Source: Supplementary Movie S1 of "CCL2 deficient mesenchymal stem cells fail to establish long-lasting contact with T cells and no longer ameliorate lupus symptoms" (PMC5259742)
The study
The authors ask how MSCs act on T cells from lupus-prone MRL.Fas lpr mice. They film the two cell types together in culture and test the role of individual chemokines by knocking them down in the MSCs with siRNA.

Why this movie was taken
It belongs to a set comparing control MSCs with chemokine-knockdown MSCs. From the order in the text, this should be the control: Balb/c mouse bone marrow MSCs given negative-control siRNA (the file's caption does not state the condition). MSCs were seeded in the left chamber and T cells purified from MRL.Fas lpr spleen in the right chamber of a culture-insert dish; the insert was removed after 3 h of preincubation. Single panel, transmitted light, 10x objective, cells unstained, so no colour reports a marker. Images every 2 min for 6 h. The yellow scale bar's length is not given.

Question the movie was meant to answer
How do the T cells on the right behave over time when MSCs are on the left, and does their distribution across the field change?

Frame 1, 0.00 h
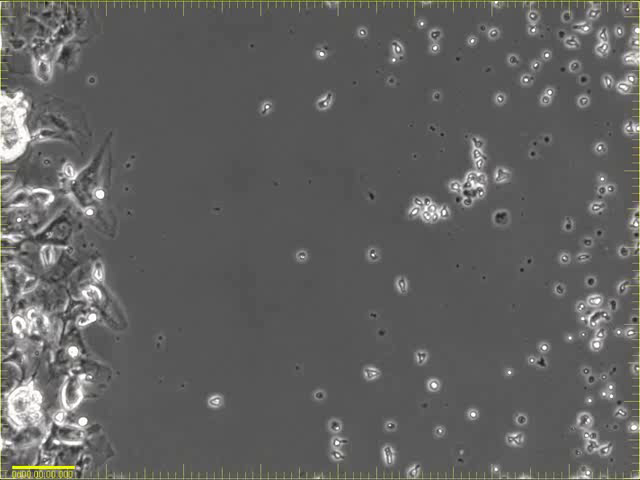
Two populations face each other across bare dish: mesenchymal stem cells on one side and lupus-prone splenic T cells on the other, with the barrier between them just removed. The MSCs are large, adherent stromal cells, and those at the margin spread thin lamellae and pointed processes into the gap. MSCs are known to secrete chemokines. On T cells, these bind Gi-coupled receptors that polarize actin to a leading edge and myosin to the rear, driving amoeboid crawling. The experiment asks whether such signals, diffusing across the gap, bias T-cell movement toward the MSCs; chemokine knockdown would then show which ones matter.

At this starting point the T cells are concentrated far from the MSCs and thin out toward them, with a few already in the gap, so later arrivals must be judged against this baseline. Many are round and phase-bright, but others are elongated or wedge-shaped, suggesting that some are already polarized and perhaps motile. Two tight clusters show cells adhering to one another, while small dark bodies are probably dead cells or fragments. Compact bright cells lie on or among the MSCs; without labels, they could be rounded MSCs or other cells. One frame cannot show movement or direction.

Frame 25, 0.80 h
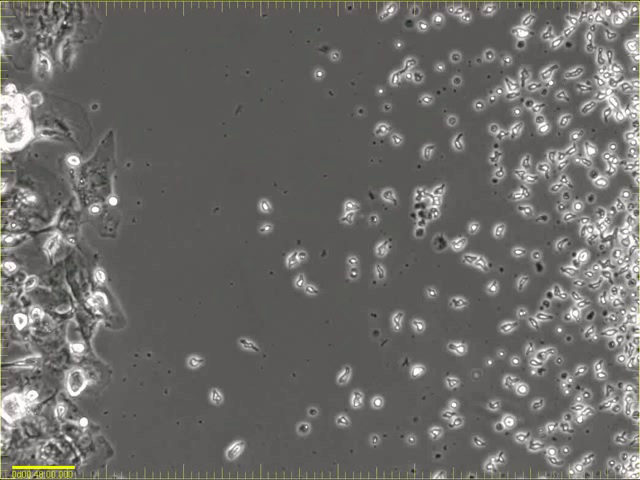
The T cells are migrating into the gap: cells crowd in from the T-cell side, slowly at first and then rapidly after about 0.4 h, so what was visible at the start was only the fringe of a larger population. Many are now elongated with narrow tails, as expected for amoeboid crawling. Their typical step is about one cell length in 4 min. Up to 0.4 h these steps split evenly toward and away from the MSCs; afterwards about three quarters point toward them, a net bias of roughly a third of a cell length per step. The smaller cluster breaks up as its cells leave.

The other cluster keeps its dark, probably dead members and shifts toward the MSCs. So does a large, dark, granular cell that no T cell touches for most of the interval, while a round mid-gap cell and specks stuck to the dish stay put. A weak current along the dish could carry loose bodies and add to the T cells' bias, although the individually varied T-cell paths still need active crawling. None has crossed to the MSCs, whose margin barely moves. Chemokines could guide this advance, but random crawling out of a dense reservoir would also produce it.

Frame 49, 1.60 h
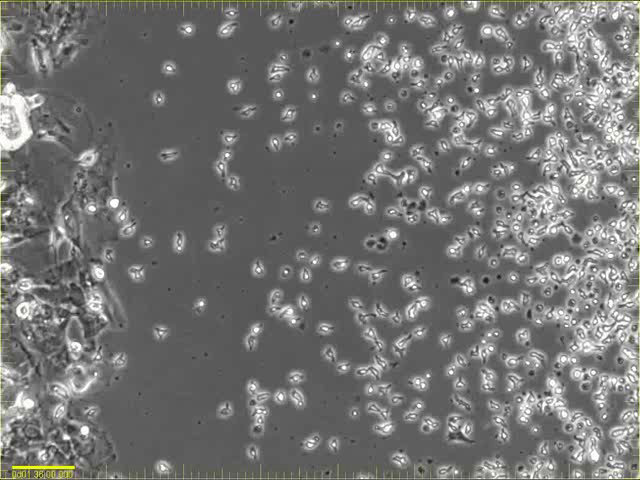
The T cells now cross the gap, and their pioneers reach the MSCs: one or two lie beside the MSC margin from about 1.1 to 1.2 h, and by 1.6 h about ten cells touch it or sit just in front of it. Behind them, the T-cell side grows denser even as it exports cells, so the reservoir outside the field is still feeding the advance. Crawling cells repeatedly gather into short files and clumps that loosen within minutes, probably through brief adhesion or crowding rather than stable aggregation.

The mixed cluster also loosens. Its dark cells, and the large granular one, shift toward the MSCs as most loose dark bodies do, whereas specks stuck to the dish stay put. Nudging by T cells could move them, but so could a weak current. Most T-cell steps still differ in direction, with about three in five toward the MSCs, so crawling dominates over any drift.

Arrival at the MSCs is what chemokine guidance predicts, but T-cell density still falls smoothly toward them, as outward random spreading would also give. Meanwhile a marginal MSC begins to withdraw the pointed tip of a broad, thin lamella by 1.6 h.

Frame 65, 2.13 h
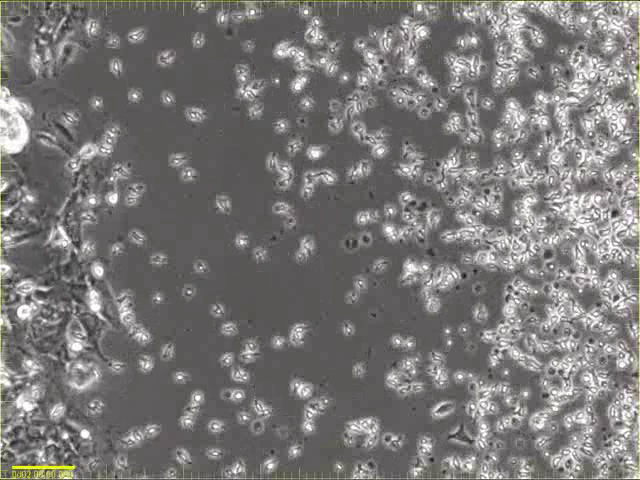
The T cells keep moving toward the MSCs, and contact with them is becoming more common. At 1.60 h about ten lay along the MSC margin; by 2.13 h about twenty do, including a short file of cells pressed along one edge. Their density no longer falls quite so smoothly: the strip beside the MSCs is now about as populated as the bare dish just in front of it. Slowing or adhesion at the MSC surface could produce this, as could guidance or simply continued arrival, so the enrichment is suggestive and still modest.

The reservoir's dense edge advances into the gap, especially after about 1.9 h. T cells there bunch into larger clumps and ragged streams with bare pockets between them, probably reflecting crowding plus transient cell–cell adhesion. A dark, star-shaped cell holds its place as T cells stream past; it is probably an adherent contaminant from the spleen, such as a macrophage.

The MSCs do not advance. One marginal cell loses much of its broad, thin lamella and draws into a narrower, granular body as T cells gather around it, so T cells close the gap. Contact, secreted signals or ordinary lamella turnover could cause that withdrawal.

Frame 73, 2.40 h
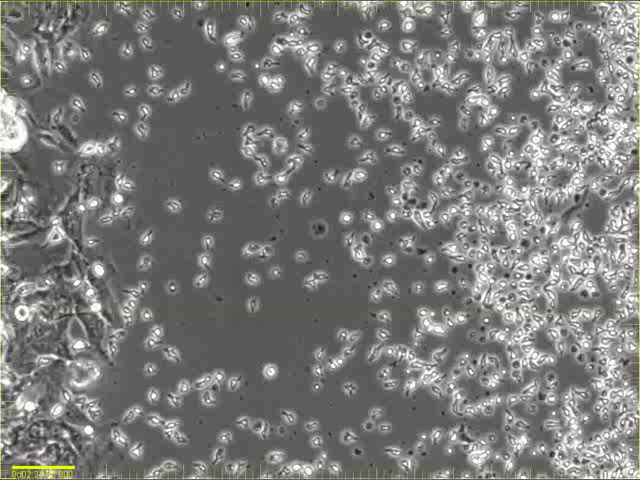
The T cells now accumulate beside the MSCs: the strip along the margin rises from about 20 cells at 2.13 h to about 33 at 2.40 h, while an equally wide band just in front stays near 20 to 25. The strip is therefore denser than the dish T cells cross to reach it, which spreading from a reservoir would not by itself predict. Slowing or adhesion at the stroma, guidance, or groups moving together could each produce it, and one interval is too short to call it lasting.

Contacts still turn over within minutes. The file pressed along one edge loosens even as the strip fills, so many cells arrive and shift rather than attach firmly. By 2.40 h the large clumps at the reservoir edge have come apart into mostly separate, elongated crawling cells, though the sharper final image exaggerates that separation. Some cells regroup farther out, including a loose ring in mid-gap, and a few appear deeper among the MSCs near one corner.

A bright spindle cell near the star-shaped one rounds up by 2.23 h, probably detaching or entering mitosis. The star-shaped cell stays put as T cells crowd around it.

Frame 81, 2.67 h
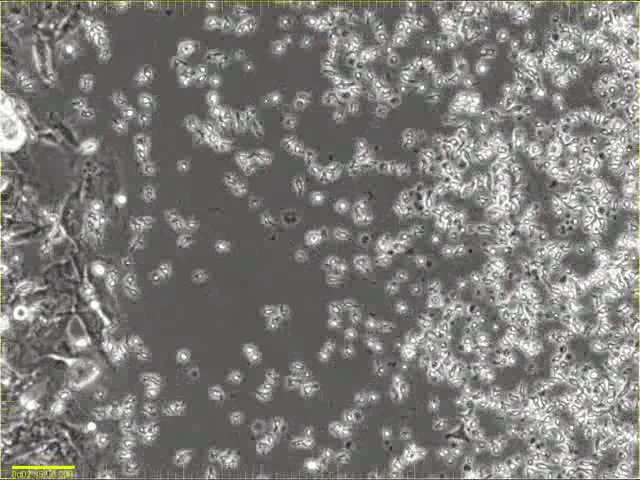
The T-cell reservoir pushes its dense edge farther into the gap by 2.67 h, while cell numbers beside the MSCs dip and recover to a similar level. The MSC strip holds scattered cells and small groups, with little buildup deeper among the MSCs, and the band in front of it partly catches up. The accumulation of the previous interval is therefore held rather than extended: attraction or slowing is possible, but strong retention is not evident.

T-cell contacts keep turning over. The loose mid-gap ring disperses by 2.50 h and cells regroup elsewhere, while bare pockets in the reservoir shift and partly refill, as expected for motile cells that adhere briefly. Smearing exaggerates the clumps at 2.67 h, so they are weak evidence of aggregation.

The star-shaped cell stays put as T cells clear from around it. The dark granular cell, now in mid-gap, instead keeps moving steadily toward the MSCs, as it has from the T-cell side. Other loose dark bodies that move go the same way, so a weak current is a real alternative to crawling or nudging. One marginal MSC appears to reshape into a tapered process, but the margin does not advance.

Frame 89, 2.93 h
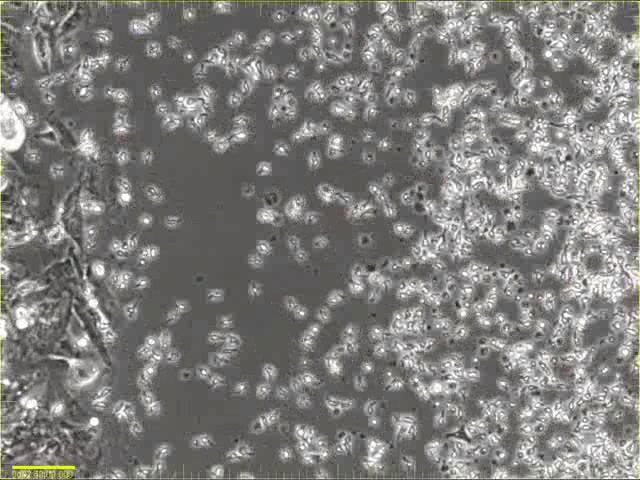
The T cells keep exchanging across the gap, but their spread is now patchier: the central mid-gap empties by 2.77 h and stays largely bare, while a strip of T cells persists along the MSC margin. That strip holds about 38 to 41 cells by 2.80 to 2.93 h, against about 28 in an equally wide band just in front. Random spreading from a reservoir would favour a steady fall in density, so this dip hints that T cells slow or linger beside the MSCs, or drift toward them. The strip itself hardly grows, however, and small groups moving on by chance could also leave the patch empty. A few more T cells seem to lie among the MSCs near the upper corner, so some may be passing the margin.

The reservoir gains a little ground. Its bare pockets open and refill within minutes, including a large one at 2.77 h, showing continued crawling and brief cell contacts.

The star-shaped cell and several dark mid-gap specks stay put because they are attached, so they cannot rule out flow. The loose dark granular cell moves about three cell lengths, obliquely toward the MSCs.

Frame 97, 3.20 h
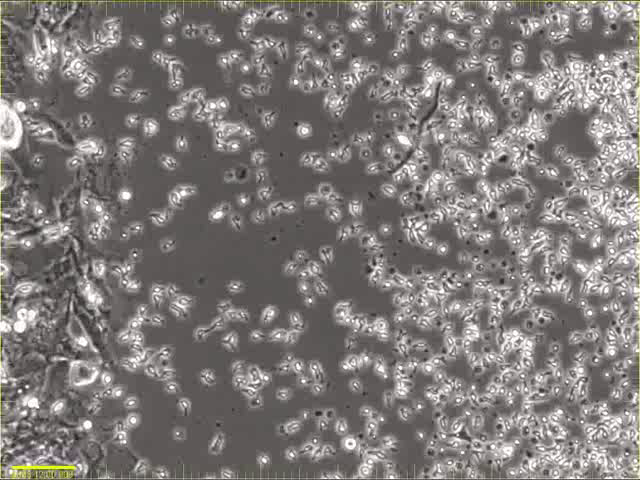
The T cells partly refill the mid-gap, which weakens the case that its emptiness came from attraction or retention at the MSCs. The bare patch persists through about 3.10 h, but by 3.20 h scattered cells and small groups occupy its upper part, leaving a smaller clearing. Groups crawling in and out could produce this alone. T cells still populate the MSC strip, including the upper corner. By 3.20 h their number there nearly equals that in the band just in front, so guidance remains possible but unproven.

The reservoir holds roughly its position while its bare pockets reshuffle, consistent with continued crawling and short-lived contacts.

A long, thin, dark strand appears at the reservoir edge from about 3.03 h and shifts slightly toward the MSCs. It shows no obvious cell body and is probably a fibre pushed by T cells, though a very stretched cell is possible. The dark granular cell also moves closer to the MSCs. A nearby dark speck and the star-shaped cell stay put, but they look attached, so crawling, nudging and a weak current remain open for the loose bodies.

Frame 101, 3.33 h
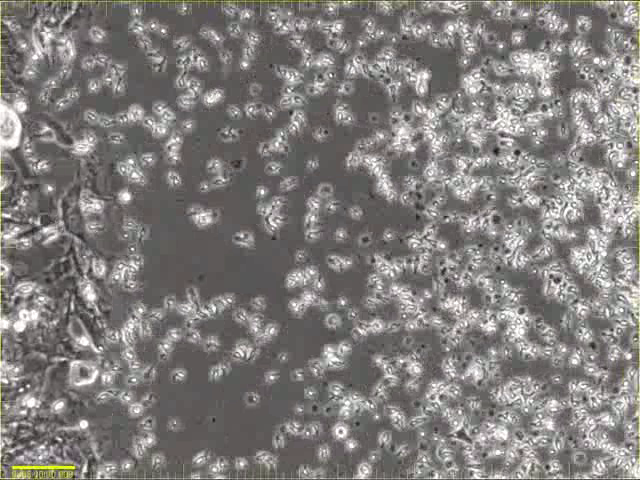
The T cells keep reshuffling across the gap while their strip beside the MSCs begins to thicken. It gains about ten cells between 3.20 and 3.33 h, as small clumps press along the margin, whereas the band just in front stays near 40. Slowing, brief adhesion or guidance could cause this; the change is only minutes old, and smearing in the last image exaggerates clumping.

The large bare pocket in the reservoir shrinks by 3.27 h and is filled by 3.33 h while another opens nearer its edge, as expected for crawling cells whose crowding and contacts are brief. In mid-gap, T cells leave the lower part and reappear in loose arcs above it, so the central clearing persists and a second opens below.

The dark strand drops from view between 3.30 and 3.33 h, just as T cells clump over its lower half and the image smears. It has probably been covered or blurred rather than lost, although a loose fibre could also lift out of focus. A round mid-gap cell, two dark specks and the star-shaped cell hold their places, and the MSC margin is unchanged.

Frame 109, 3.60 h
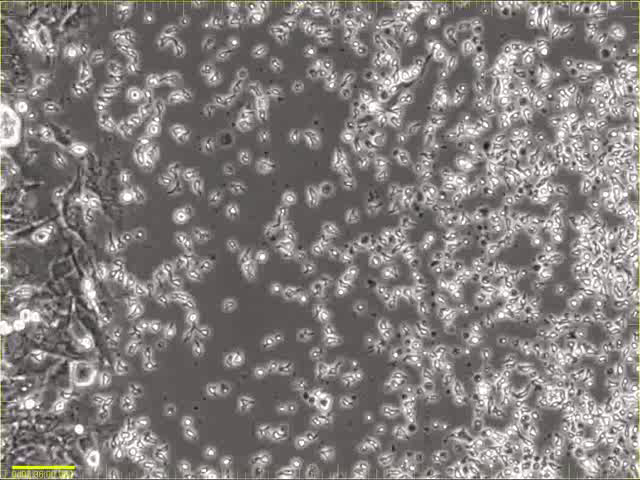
The T cells keep building up beside the MSCs while trading places across the gap. Their strip along the margin rises to about 62 cells by 3.60 h, against about 43 in the equally wide band just in front, and it fills along the upper and middle margin as well as at a lower clump. Density now dips in mid-gap and rises again at the stroma. Slowing or adhesion there, guidance, or drift that piles cells against the sheet could all give this; outward random spreading alone would not be expected to.

Scattered cells and short files also enter the central and lower mid-gap, breaking up two clearings, while another opens higher up, beside the reservoir. The reservoir edge holds roughly its place; its T cells resolve as separate, often elongated crawlers at 3.60 h, partly because that image is sharper.

The dark strand is visible at the reservoir edge from 3.40 h, so T cells or blur had hidden it. Its changing curve amid moving T cells suggests a fibre being pushed. The round mid-gap cell stays put, while the dark granular cell shifts mainly parallel to the MSC margin.

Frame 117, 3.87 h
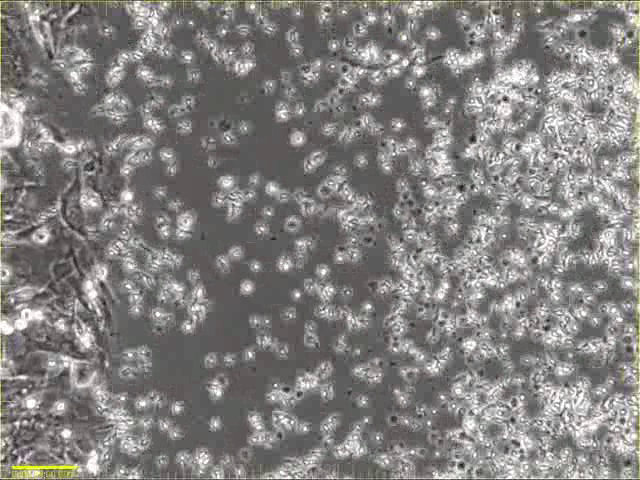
The T cells hold their excess beside the MSCs even though its members keep changing. The margin strip keeps about 62 to 68 cells throughout, against about 40 in the band just in front. Within it, a clump prominent near mid-margin around 3.73 h disperses by 3.83 h, and the lower clump loosens while other groups form. A stable number made of shifting groups points to slowing or brief contact rather than firm capture; guidance or drift could help maintain it.

Farther back, the large bare pocket in the reservoir persists until about 3.77 h, shrinks by 3.83 h and is largely filled by 3.87 h, while T cells thin out at the upper reservoir edge. The crowd at the T-cell edge of the field looks denser, so cells are probably still entering from outside, but smearing exaggerates its packing.

The dark strand swings from oblique to nearly perpendicular to the MSC margin and shifts along the reservoir edge, with more of its length exposed. Nearby dark, probably dead cells move only slightly, so T cells probably push this loose fibre. The MSC margin holds its place.

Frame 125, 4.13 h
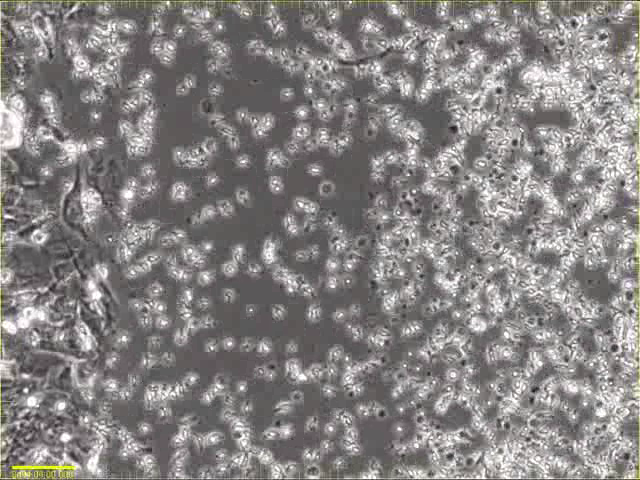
The T cells keep crawling between reservoir and stroma, and their excess near the MSCs broadens. Short files and small groups enter the bare patch in front of the lower MSC margin by about 4.00 h, and others bunch along its upper part by 4.13 h. The band just in front of the stromal strip gains about ten cells while the strip itself loses about as many, so the two become similar; mid-gap farther out stays sparser and its clearings relocate. T cells therefore stay more crowded near the MSCs than midway, with free exchange between margin and adjacent dish, as slowing, weak guidance or drift would give.

At the reservoir, T cells loosen from large clumps into separate crawlers and spread slightly farther into the lower gap. Pockets close in one place and open in another, including one at the upper edge by 4.10 h, so local crowding remains short-lived.

Dark bodies at the reservoir edge and the dark granular cell creep in the same oblique direction toward the MSCs. Such shared motion suits a weak current at least as well as separate crawling or nudging. The strand tilts but stays nearby, and the MSC margin holds its place.

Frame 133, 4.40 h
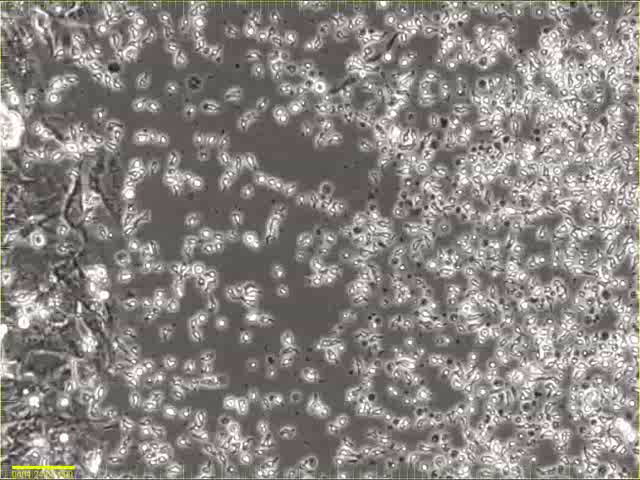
The T cells remain in rapid exchange between reservoir and stroma, with little net change in their overall distribution. The bare pocket at the upper reservoir edge fills by about 4.23–4.27 h, while T cells leave the neighbouring mid-gap, where a broad clearing stands by 4.37 h. By 4.40 h a loose file runs obliquely across mid-gap, probably cells briefly in contact or following one another. The reservoir separates into round and elongated individuals, though the sharper image exaggerates this loosening.

At the MSCs, the upper clump present at 4.13 h disperses and the lower file breaks up, while other small groups occupy the strip, which covers about as much dish as before and slightly more near its lower end. That again indicates brief contact rather than capture; a weak chemokine bias on direction remains possible.

The round mid-gap cell holds its place even as the file reaches it, and the MSC margin shows no clear advance. The loose dark granular cell continues obliquely toward the MSCs by two to three cell lengths, whereas the strand tilts steeply amid moving T cells. T cells probably push the strand; the granular cell may be crawling or drifting.

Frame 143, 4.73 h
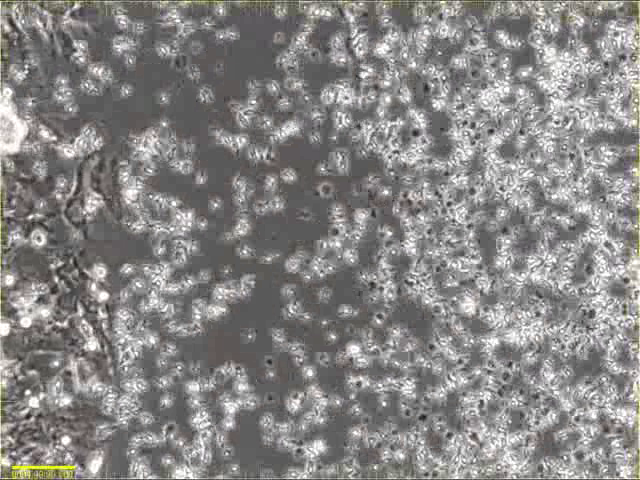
The T cells redistribute unevenly along the MSC border. From about 4.57 h they pack the strip in front of its middle and lower parts, covering roughly four fifths of the dish there at 4.73 h, while the mid-gap behind stays much sparser. This prolongs the excess beside the MSCs seen since about 3.6 h and sharpens it locally. Denser cells beside the MSCs than in mid-gap is what guidance, slowing near the stroma or drift against the sheet would produce. The upper margin stays less crowded, covered only a little over half, so any effect is not uniform, and groups crawling together remain an alternative. Smearing also exaggerates the packing.

Contacts among T cells stay short-lived: the oblique mid-gap file is gone by 4.47 h, and a clearing beside the upper reservoir, obvious at 4.67 h, is crossed by loose groups at 4.73 h. The reservoir remains dense despite this traffic, which fits continued supply from outside the field.

The strand swings abruptly to lie nearly parallel to the MSC margin between 4.67 and 4.73 h, probably pushed by T cells. The round mid-gap cell and a dark speck hold their places, but the loose granular cell creeps on toward the MSCs, so a weak current is not excluded.

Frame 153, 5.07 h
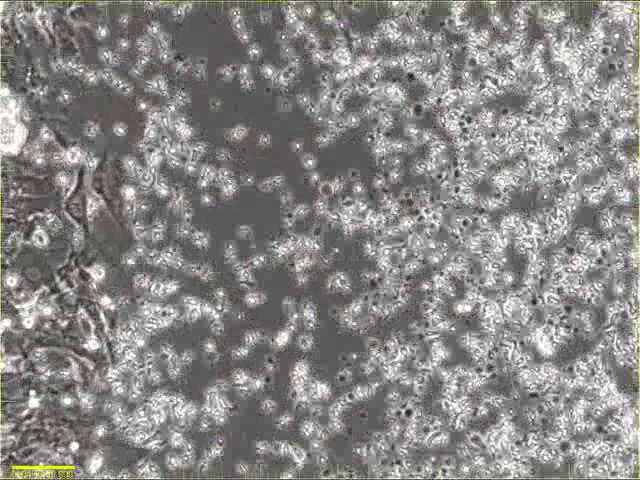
The T cells pack more densely along the MSC margin. The lower crowd thickens by 4.90 h and is still there at 5.07 h, and the strip's upper part fills too, from a little over half covered to about three quarters, while mid-gap coverage stays near half. The strip now holds about 75 to 80 cells, against about 55 just in front and 45 to 55 in mid-gap. Because this bias has outlasted the earlier brief clumps, slowing, adhesion, guidance or drift toward the MSCs becomes more plausible, though cells crawling in groups could still contribute. T cells mostly gather just in front of the MSCs rather than among them, and a stretch close against the upper margin stays nearly bare.

Supply continues from the reservoir, whose upper edge pushes modestly into the gap. Files and clearings still rearrange within minutes, so most T-cell contacts remain brief.

Within the reservoir, a large, round, bright cell seen at 4.80 h is replaced by a tight bright pair at 5.07 h. It may have divided, but a neighbour could have joined it. The dark granular cell has stopped in front of the upper MSCs, perhaps by attaching, and the MSC margin holds its place.

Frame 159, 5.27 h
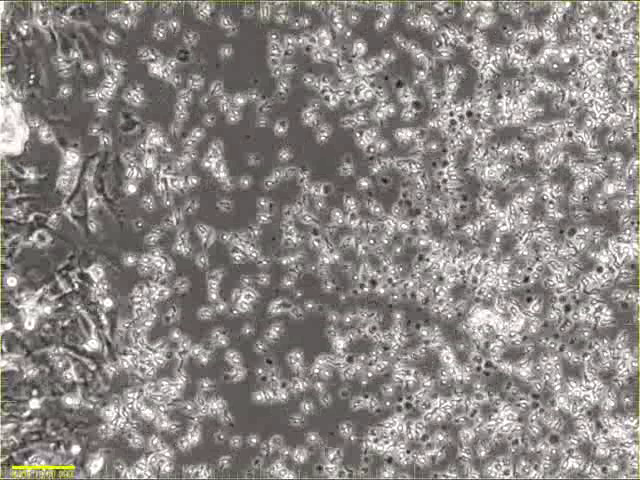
The T cells keep their bias toward the MSC margin, strongest at its lower end, while its membership keeps turning over. By 5.20 h the lower crowd separates into denser patches and files, one reaching far into the gap; by 5.27 h that file has gone, yet the strip beside the stroma is still well populated. A zone that stays occupied while its groupings change fits cells slowing or briefly adhering near MSCs better than firm capture, with guidance still possible. T cells also enter the nearly bare stretch along the upper margin, so the unevenness noted earlier is at least partly temporary.

Loose groups fill the central mid-gap clearing as another opens lower down, as local crawling would do. Repeated images make the pace look jumpier than it is.

A dark, granular body newly beside the upper MSC margin may be a dying cell or debris. The tight bright pair can no longer be identified with confidence, so division remains unsupported. A dark mid-gap speck and the granular cell that had stopped earlier stay fixed, whereas loose dark bodies in the reservoir still creep toward the MSCs, so a weak current remains possible.

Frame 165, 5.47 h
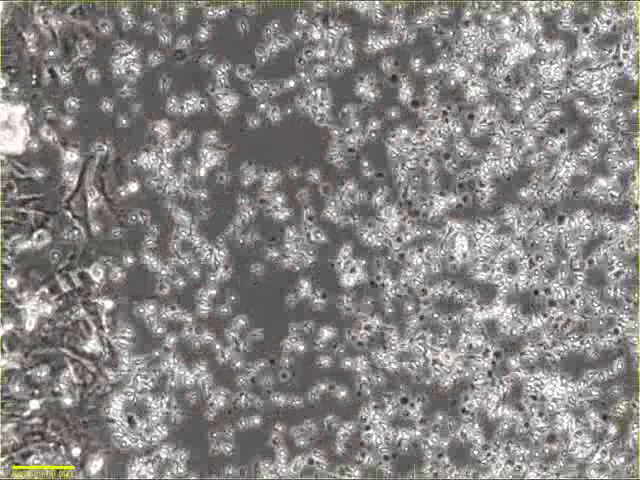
The T cells keep regrouping beside the MSCs without a clear net gain. Their lower-margin crowd persists but changes shape: its upper part loosens into files and scattered cells by 5.40 h, while cells farther down gather by 5.47 h into a ring around a small open centre containing a dark body. They may be adhering around a dying cell, but this could also be chance packing, like the earlier loose rings. Another group builds in front of the middle MSC margin, and the stretch above it thins again. Continued occupancy with shifting groups still fits slowing or brief contact near the stroma, with guidance unproven.

In mid-gap, T cells vacate one clearing by 5.33 h, which narrows but persists, and a second widens nearer the upper margin. The reservoir stays dense behind them.

The dark granular body beside the upper MSC margin is gone by 5.33 h, so it was probably loose debris or a detached cell rather than anchored. A mid-gap speck stays fixed, as something stuck to the dish would even in a weak current. The MSC margin holds.

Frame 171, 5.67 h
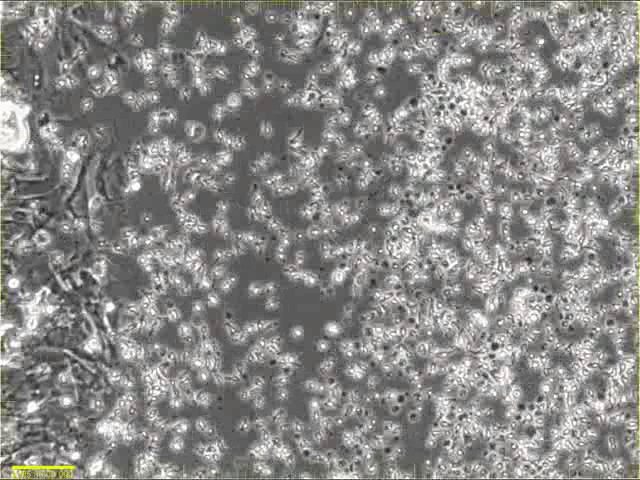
The T cells break up the ring beside the lower MSC margin, so it was a passing arrangement rather than stable adhesion around a dying cell. By 5.53 h its centre has closed into a clump, and by 5.67 h the cells there have loosened into smaller groups, though the strip remains well populated. Brief contact or slowing near the stroma still fits better than capture, with guidance unproven. A few more T cells appear near the uppermost MSCs, while the stretch just below stays sparse.

In mid-gap, scattered T cells fill the upper clearing by 5.67 h, and the lower one persists but widens toward the reservoir, as expected if groups crawl locally. A reservoir pocket sharp at 5.60 h is largely refilled by 5.67 h, so crowding there stays short-lived; repeated images make these shifts look more sudden than they are.

A curved dark strand, probably the same loose fibre, is visible at the upper reservoir edge. The MSC margin does not advance.

